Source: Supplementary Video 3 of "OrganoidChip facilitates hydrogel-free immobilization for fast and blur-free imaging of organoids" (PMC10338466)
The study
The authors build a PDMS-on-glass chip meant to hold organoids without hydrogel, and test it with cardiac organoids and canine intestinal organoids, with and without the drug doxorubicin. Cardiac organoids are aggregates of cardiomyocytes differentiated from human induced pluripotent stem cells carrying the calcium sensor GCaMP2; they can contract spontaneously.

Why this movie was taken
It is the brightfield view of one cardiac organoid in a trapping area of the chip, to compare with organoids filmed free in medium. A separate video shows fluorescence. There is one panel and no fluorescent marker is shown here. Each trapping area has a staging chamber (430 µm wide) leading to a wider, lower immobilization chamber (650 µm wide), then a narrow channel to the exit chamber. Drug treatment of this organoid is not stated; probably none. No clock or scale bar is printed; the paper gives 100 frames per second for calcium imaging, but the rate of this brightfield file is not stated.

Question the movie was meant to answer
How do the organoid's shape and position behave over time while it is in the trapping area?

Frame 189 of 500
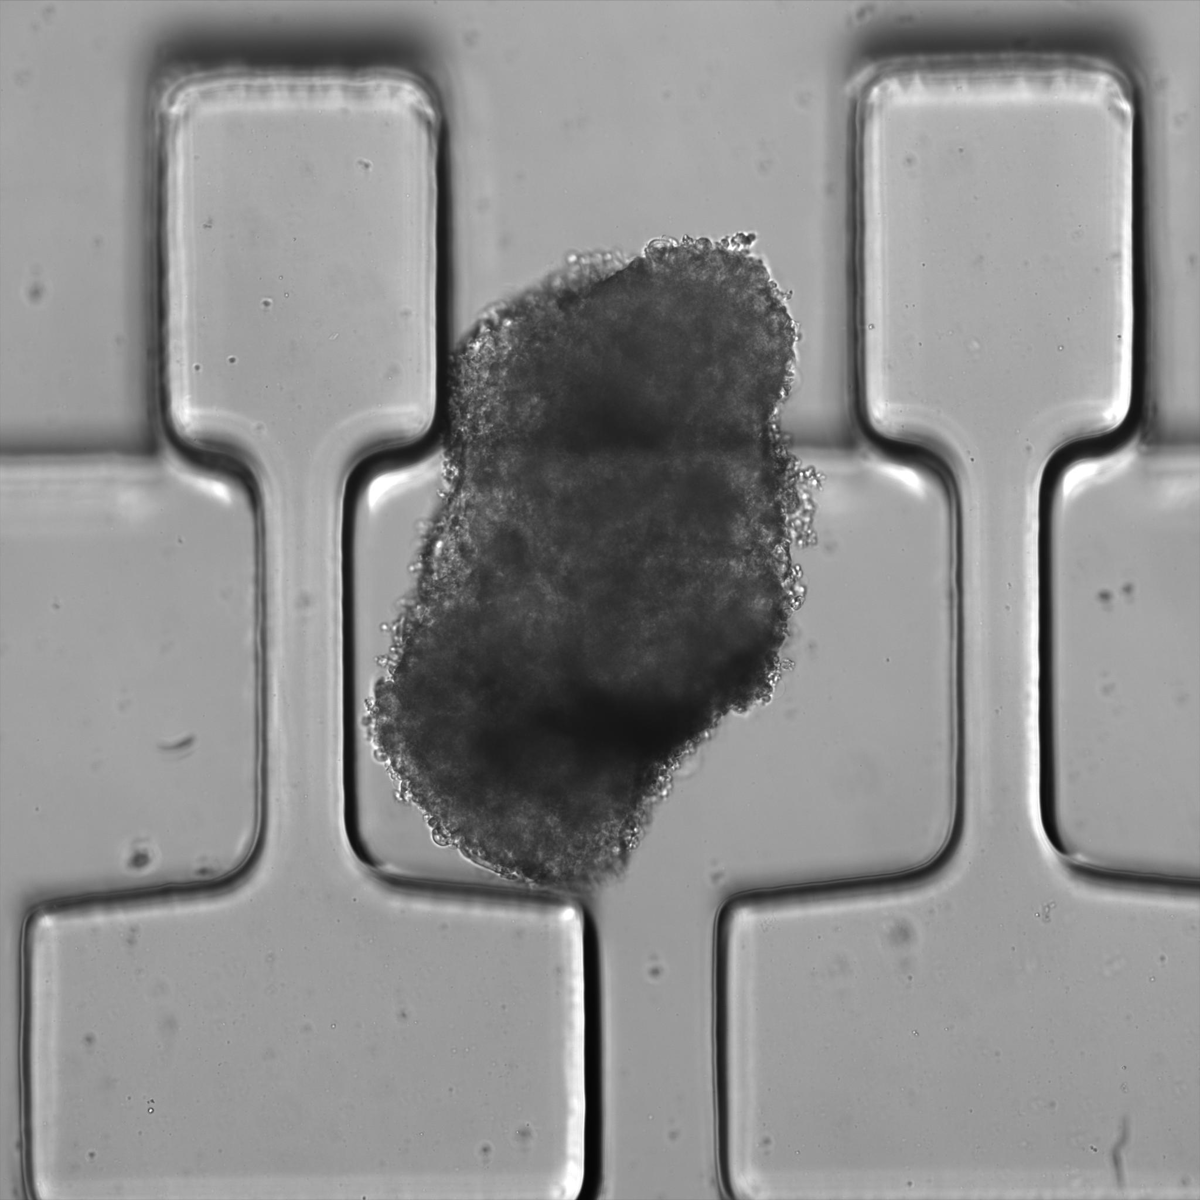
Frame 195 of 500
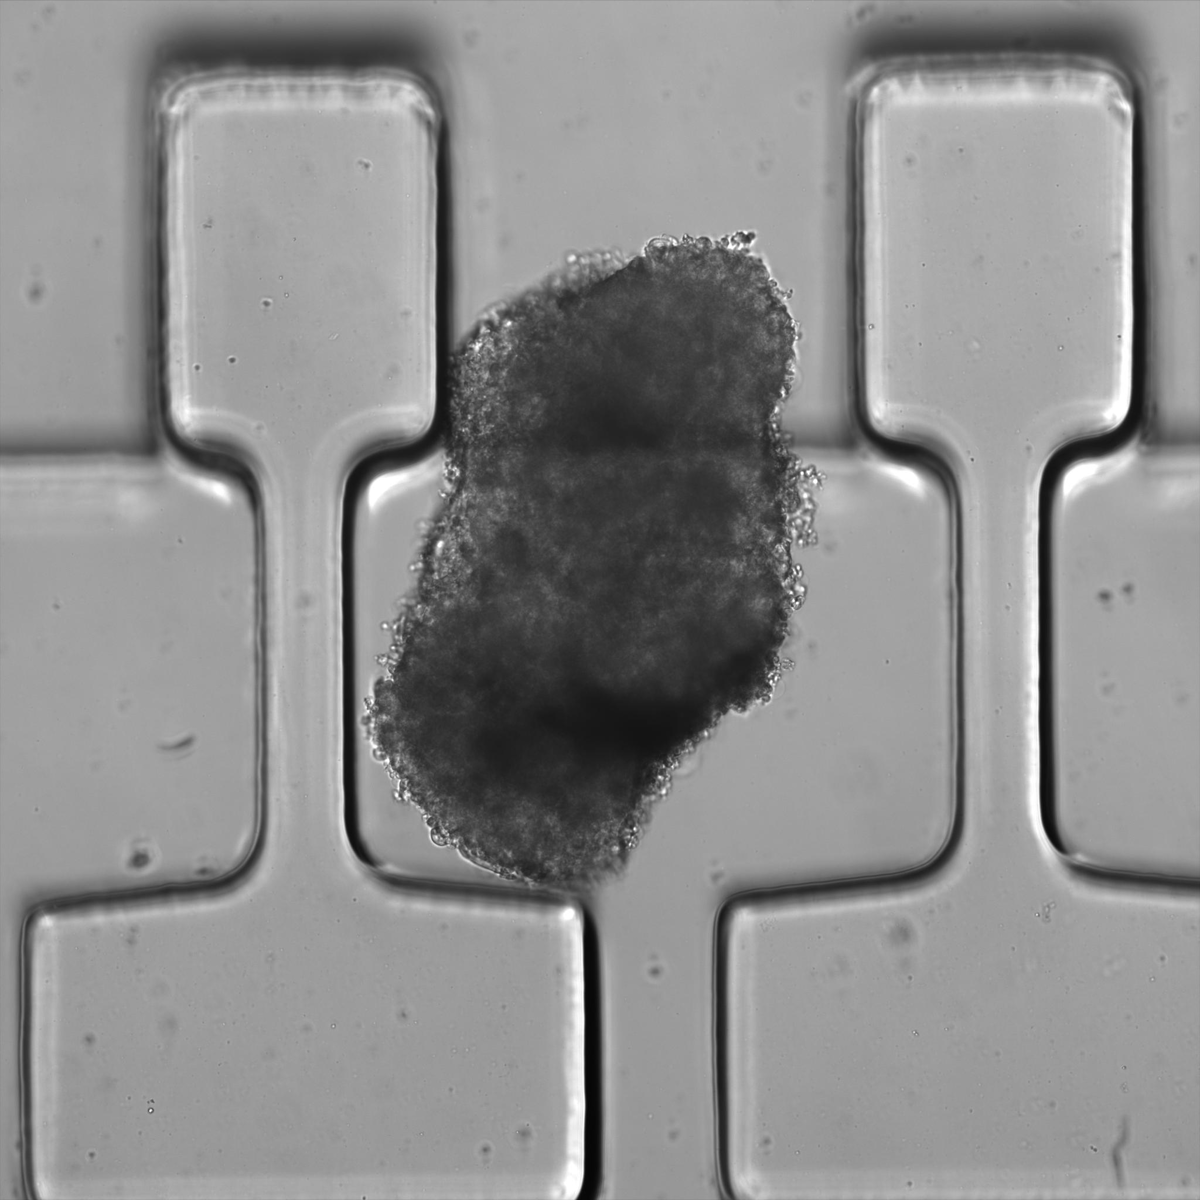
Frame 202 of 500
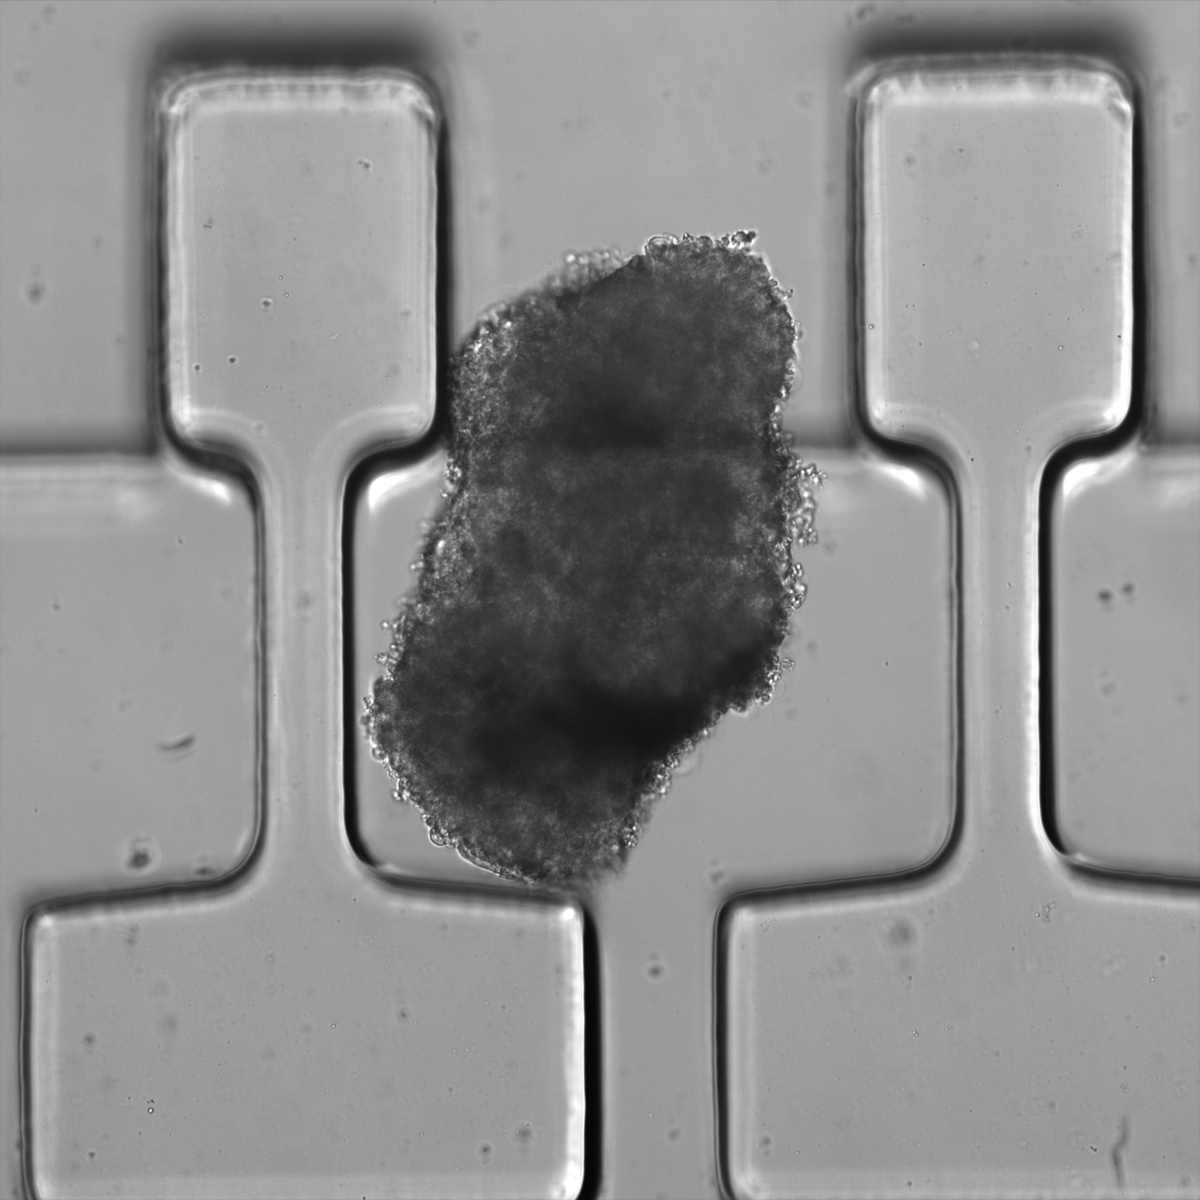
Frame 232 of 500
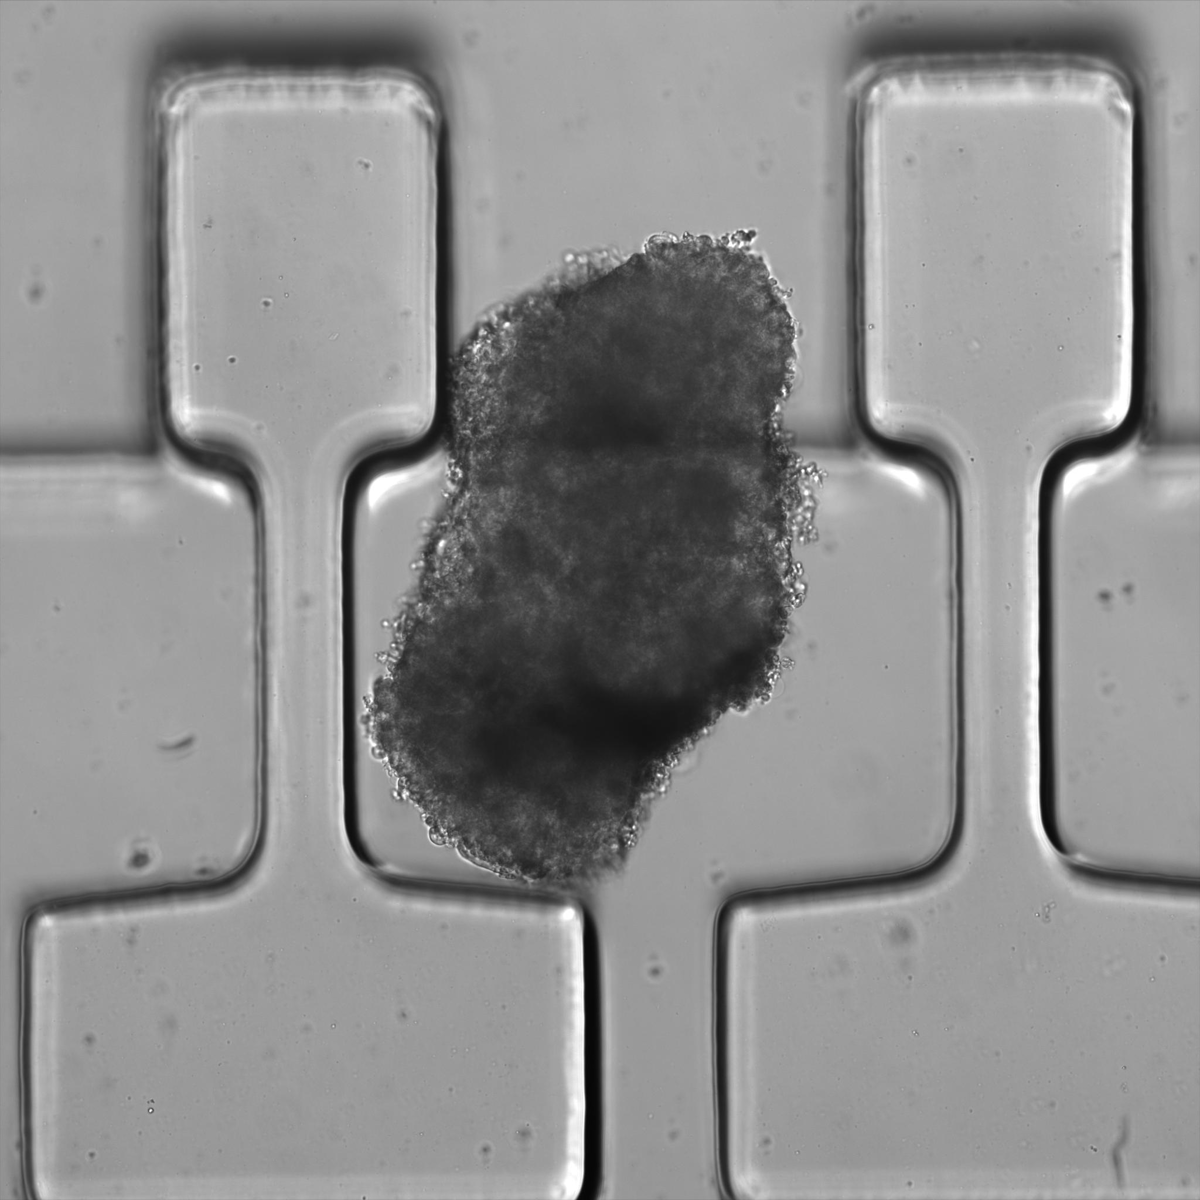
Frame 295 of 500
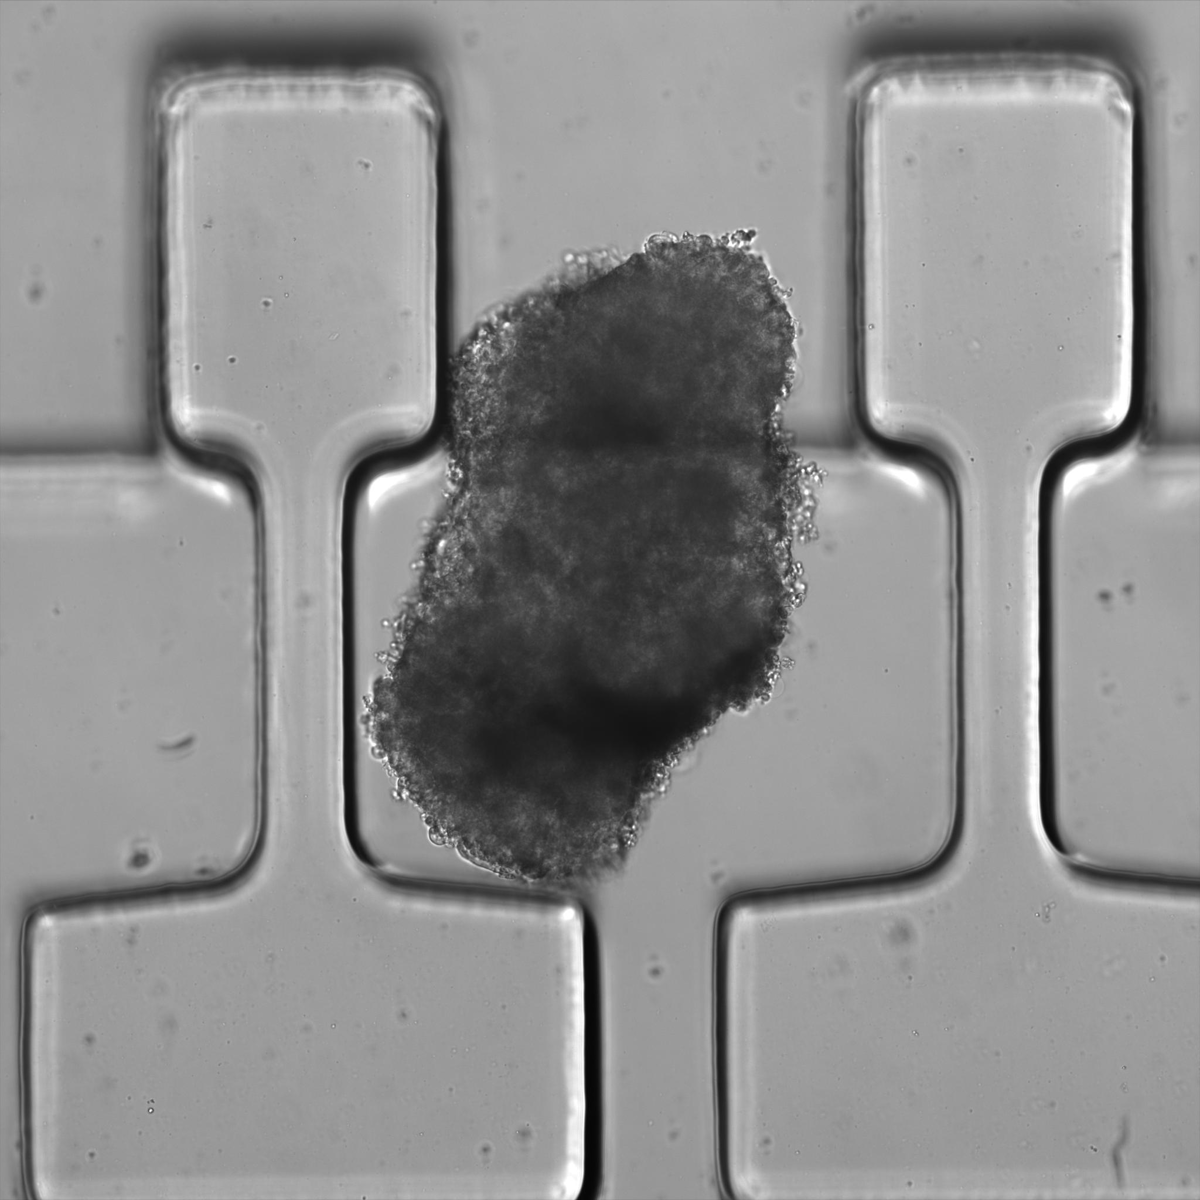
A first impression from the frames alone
The exit lobe releases first in both beats while the neighbouring bulge is still held. Seen: near frame 189 the lower corner-side flank has recovered about 40% of its movement while the bulge just beyond the step has barely started. The same order returns near frame 380. Noted from the companion calcium movie, apparently of the same organoid: the exit lobe and adjoining flank peak about 0.1 s earlier and decay sooner than the staging end. Inference: one electrically coupled tissue may contain two domains with different transient lengths, from fused aggregates of different maturity, regional calcium handling, or different mechanical load. The exit part lies under the lower ceiling, so compression could itself shorten the transient there through mechano-electric or calcium-buffering feedback. That would make the timing difference partly a product of the trap.

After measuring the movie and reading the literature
One heart organoid holds two calcium territories
In the one trapped beating heart organoid filmed, calcium peaks about a tenth of a second sooner in one territory than in the rest, and the exit end also relaxes first, but the neighbouring bulge moves back late although its own calcium falls early, perhaps because slower tissue holds it.

This rests on one trapped organoid, two filmed beats and a separate calcium film. The deciding test, the same organoid free or turned round, cannot be run here, so cause is untested.

The movement is real. At frame 189 the lower-left flank of the exit lobe has recovered 40% of its displacement, and at frame 380 41%. The bulge beyond the step has recovered 26 and 28%, or 18 and 21% in the patch nearest the step. The order holds in two of two beats, but 'barely started' overstates the bulge's delay.

Displacement is a poor witness in tissue that is pushed and pulled, so I tracked the interior and computed local shortening. Half-relaxation comes at frame 189 in the exit lobe, 196 in the bulge and 201 at the staging tip, in the same order in beat two. Strains are small and partly out of focus.

The companion calcium movie appears to show the same organoid. All parts reach half-rise within about 20 ms, yet calcium peaks at 7 frames in the exit lobe and 17 in the staging tip, and half-decays at 28 and 43. Beat-to-beat scatter is about 0.4 frame. At the paper's 100 frames per second, the peak difference is about 0.1 s, as the reader noted. Areas of equal amplitude still differ, so indicator saturation is not the whole story.

Several results go against a simple account. The bulge is calcium-fast: its calcium half-decays at 30 frames, before the flank's 34, yet its strain relaxes later. I infer that slower tissue holds it, but unequal geometry would also do. Strain timing follows calcium only moderately (rho 0.55; 0.33 below the step), and calcium amplitude (0.55) and plain position (0.63) predict it as well.

The low ceiling does not by itself draw the boundary. Nearly all fast tissue lies below the step, but 38-43% of the area below the step is slow. In one different organoid swimming free, durations are 1.6-1.9 frames in the end parts against 2.1-2.3 in the middle. That film has about nine frames per beat and was corrected for translation only, so it is weak support for an intrinsic origin. Compression may contribute.

The paper averages calcium over regions and uses these movies to show immobilisation; its supplement tests compression on beating rate. Figures 3 and 4 stayed unopened. Unequal units pulling on each other are known in monolayers. What remains is a modest new case: two calcium territories beside a strain map in one 3D organoid.

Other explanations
1. Compression under the low ceiling shortens the transient (about 15% as main cause; a contribution is not excluded). For: 99.7-100% of fast pixels lie below the step. Against: 38-43% of the below-step area is slow. Untested without an untrapped recording. 2. Indicator saturation or amplitude effect (about 15%). For: dF/F is larger in slow tissue (r 0.50-0.61), GCaMP responds nonlinearly (established), and in the free organoid the longer middle parts are also mostly the larger ones. Against: at matched amplitude (dF/F 1.9-2.2) below the step, right v left/exit peaks are 15.1 v 7.8 frames and CaTD50 39.4 v 31.9 (81 v 825 pixels); saturation would not itself change strain timing. 3. Activation delay only: rejected as main cause, about 20 ms v 100 ms. 4. Motion, drift or focus artefact: under 5% for calcium, larger for strain; no formal motion or thickness correction of the calcium was done, so that half of the reader's refutation test is not run. 5. Geometry, with edges following unequal paths: fits the bulge-flank order well, and I cannot separate it from mechanical holding; it does not explain the calcium territories.

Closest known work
Nearest opened: PMC9299844 (matching passages). hiPSC-cardiomyocyte monolayers on rigid surfaces show heterogeneous, multiphasic contraction; a model has high-calcium cells shortening while lower-calcium neighbours are stretched. Same: unequal units pull on each other, so movement does not report local activation. Differs: 2D, cell-cluster scale, calcium amplitude rather than duration, homogeneous measured action potentials. What is left as new: a two-territory map of calcium duration beside local strain timing in one 3D organoid. PMC5929561 (opened at matching passages): fused cardiac spheroids with voltage mapped across parts and delay through fibroblast volumes; no relaxation or calcium territories in those passages. PMC7028825 (not opened, abstract opening only): mechano-calcium feedback in a cardiomyocyte model. PMC9917890 (not opened): regional calcium heterogeneity in sheep atria. Nine searches found no such map, but search covers titles and abstracts only.

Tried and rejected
Mask-based registration of brightfield to calcium fitted poorly and misplaced the step; replaced by chip landmarks. First attempts at the free-organoid movie failed: a function error and segmentation of camera background; fixed in a check. Duplicate frames, drift and lamp change rejected as causes. CaTD50 regressed on step, amplitude and a tilted plane gave R2 0.54, 0.43 and 0.80, but the step was placed too low (row 117 instead of about 97-104), so these are only indicative. Edge displacement does not follow calcium over the whole organoid (rho 0.12, 52 patches), though it does below the step (0.60, 36 patches). In the free organoid the first-to-last order of the parts' half-decay (1.80, 2.26, 2.36, 2.18, 2.02, 1.83 frames) is near its time resolution.

